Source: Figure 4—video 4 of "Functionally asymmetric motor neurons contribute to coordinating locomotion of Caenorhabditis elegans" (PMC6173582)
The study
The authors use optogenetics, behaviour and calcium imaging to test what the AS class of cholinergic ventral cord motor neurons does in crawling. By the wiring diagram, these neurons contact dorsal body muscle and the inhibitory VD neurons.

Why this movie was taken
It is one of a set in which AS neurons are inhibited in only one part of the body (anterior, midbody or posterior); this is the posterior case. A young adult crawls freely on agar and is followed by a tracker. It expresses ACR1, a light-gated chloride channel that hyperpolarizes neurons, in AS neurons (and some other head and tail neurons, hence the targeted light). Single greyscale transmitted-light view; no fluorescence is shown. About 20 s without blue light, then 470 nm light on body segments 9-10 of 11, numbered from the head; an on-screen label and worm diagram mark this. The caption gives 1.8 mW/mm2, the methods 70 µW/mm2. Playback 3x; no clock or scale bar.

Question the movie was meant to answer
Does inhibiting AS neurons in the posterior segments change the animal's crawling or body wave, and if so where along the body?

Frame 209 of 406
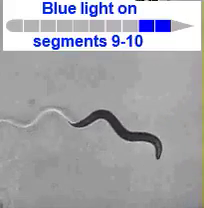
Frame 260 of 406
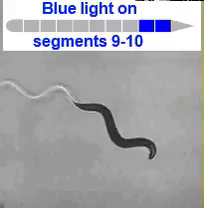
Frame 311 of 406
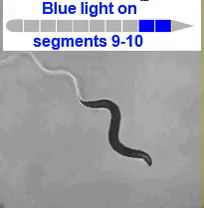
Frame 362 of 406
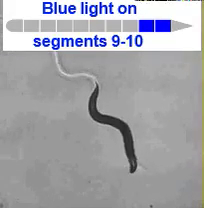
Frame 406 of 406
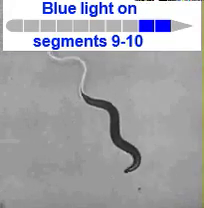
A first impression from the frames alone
Head keeps swinging while the body wave stalls: a bend is started, erased at the neck, then remade. The frames show the head bent to one side at 348, swung back with a nearly straight neck at 359-362, then bent to the first side again at 371-382. Meanwhile the midbody and posterior hold almost the same shape and the tail stays at one place in its groove. Handover resumes by 394-406 with the light still on. Head oscillation is therefore briefly separated from the trunk wave, and the failure lies far in front of the inhibited segments. Inference: posterior AS loss, or ACR1 in tail neurons, may weaken a tail-to-head signal or forward drive that lets the neck accept a new bend. A spontaneous pause fits equally well in one animal.

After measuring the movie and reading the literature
Crawling worm pauses while its head swings
In one worm, about 13 seconds after light was put on its rear, the body wave stopped for roughly 3.5 seconds while the head shortened, straightened and bent again, and crawling then resumed with the light still on; whether the light caused this pause cannot be told.

Untested first: cause. This is one event in one animal; the no-retinal 9-10 control and the other posterior-light animals are not in the files.

The first reader's observation holds. Midlines from all 406 frames give regular head-to-tail bands that slow mildly in the light, then go flat between frames 345 and 382, about 13 to 17 s into illumination. Wave progress falls from 35 (dark) and 30 (earlier light) to 2, then recovers to 23 (% body length per 25 frames) with the light on. Meanwhile the head bend relaxes from about +6 to zero by 358-361 and returns to +6 on the same side; the neck stays nearly straight and the trunk holds its bends. This is one straightening and re-bending, not continued oscillation. Duplicate frames and camera motion do not explain it.

The stills hid a shortening of about 4%, mostly in the head (17.7 to 13.2 px), with median trunk length unchanged. That head measure is noisy and sometimes reaches 14-15 px in the dark. Defecation shortens the body in two steps and interrupts crawling. Two troughs are present here, with small trunk dips, but they are 2.1 s apart rather than 4.5 s and posterior width does not change. It is weakened, not excluded.

Was the light responsible? Evidence points both ways. For a spontaneous pause: late onset, whole trunk still, release under constant light; whole-body inhibition acts in about 1 s and is not released in the usable trace. Wild-type worms make such stops. Against: slow runs occur in 0 of 4 ACR1 animals in the dark and in 4 of 4 in the light, although the other three were lit elsewhere; and the 9-10 group slows from about 0.30 to 0.20 mm/s, n=12. I put a spontaneous pause at 50% and a light effect at 30%.

The idea that the wave fails at the neck is not supported: neck, midbody and posterior are all still. The paper says posterior inhibition had no obvious effects, yet Fig. 4D IV appears to plot this very animal, stall included. Anteriorward coupling is already documented, so a tail influence on the head would not be new in kind. Verdict: observation confirmed, cause undecided, most likely an ordinary pause.

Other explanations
1. Light- and ACR1-dependent loss of forward drive from the tail region (posterior AS, or off-target tail neurons), making pauses likelier: about 30%. For: mean speed of 9-10-lit animals falls from about 0.30 to 0.20 mm/s, n=12; slowing here after onset; slow runs only in light; tail-to-head coupling exists (PMC5780042). Against: 13 s delay, recovery under constant light; no no-retinal control for 9-10.
2. Defecation motor programme: about 15%. For: two length troughs (about 354 and 376, 2.1 s apart), both matched by a small dip in tail-side length (tail-to-bend 42.5 px at 351, 41.9 at 375; a check: trunk 99 px at 357-360 and 378), a wider anterior (5-8%, a check, inside the dark maximum), and known suppression of forward motion, often with slight backing, between contractions (PMC4657007). Against: published gap 4.5 s; posterior width flat; the dips are within noise; no expulsion seen. The animals were off food. Same measure does find trunk shortening (123 to 118 px, head unchanged) with posterior widening in fig4-video2 at 200-228, but that spans its light onset (206), so it is only a candidate positive control.
3. Nose touching something, or tilting out of focus: about 5%. For: pale mark at nose, dark blunt tip. Against: the mark may be the nose's own imprint.
4. Freeze, splice or tracking artefact: below 1%.

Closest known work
Nearest: PMC6173582 (source, opened): plots this event in Fig. 4D IV and group slowing; does not discuss the pause. Left as new: only the description of the head relaxing, shortening and re-bending during one stall.
PMC6736843 (opened, passages): RIS-driven stops with posture held. Same: trunk halt. Differs: RIS activation elongates the anterior third.
PMC5780042 (opened, passages): neck inhibition separates head and tail rhythms; midbody manipulation entrains the head. Differs: site is neck or midbody, AS neurons not tested singly, tail keeps oscillating.
PMC4657007 (opened, passages): defecation suppresses forward motion. Differs: posterior contraction and 4.5 s gap.
PMC8560089 (opened, passages): phase responses to brief muscle inhibition; not AS.

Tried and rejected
Freeze or splice. Threshold effect on length (same direction at 95-125). Defecation: tested by regional width and trunk/head lengths, weakened, not excluded. Reversal: wave shift is briefly negative (about -10) near 351; head shortening moves fractional coordinates, but the bend's zero crossing also shifts about 4 px tailward in ground coordinates at 343-351, within possible accumulated registration error, so a very small backing movement is not excluded. Midlines fail when animals coil (fig4-video1 after about 380; end of fig4-video3).

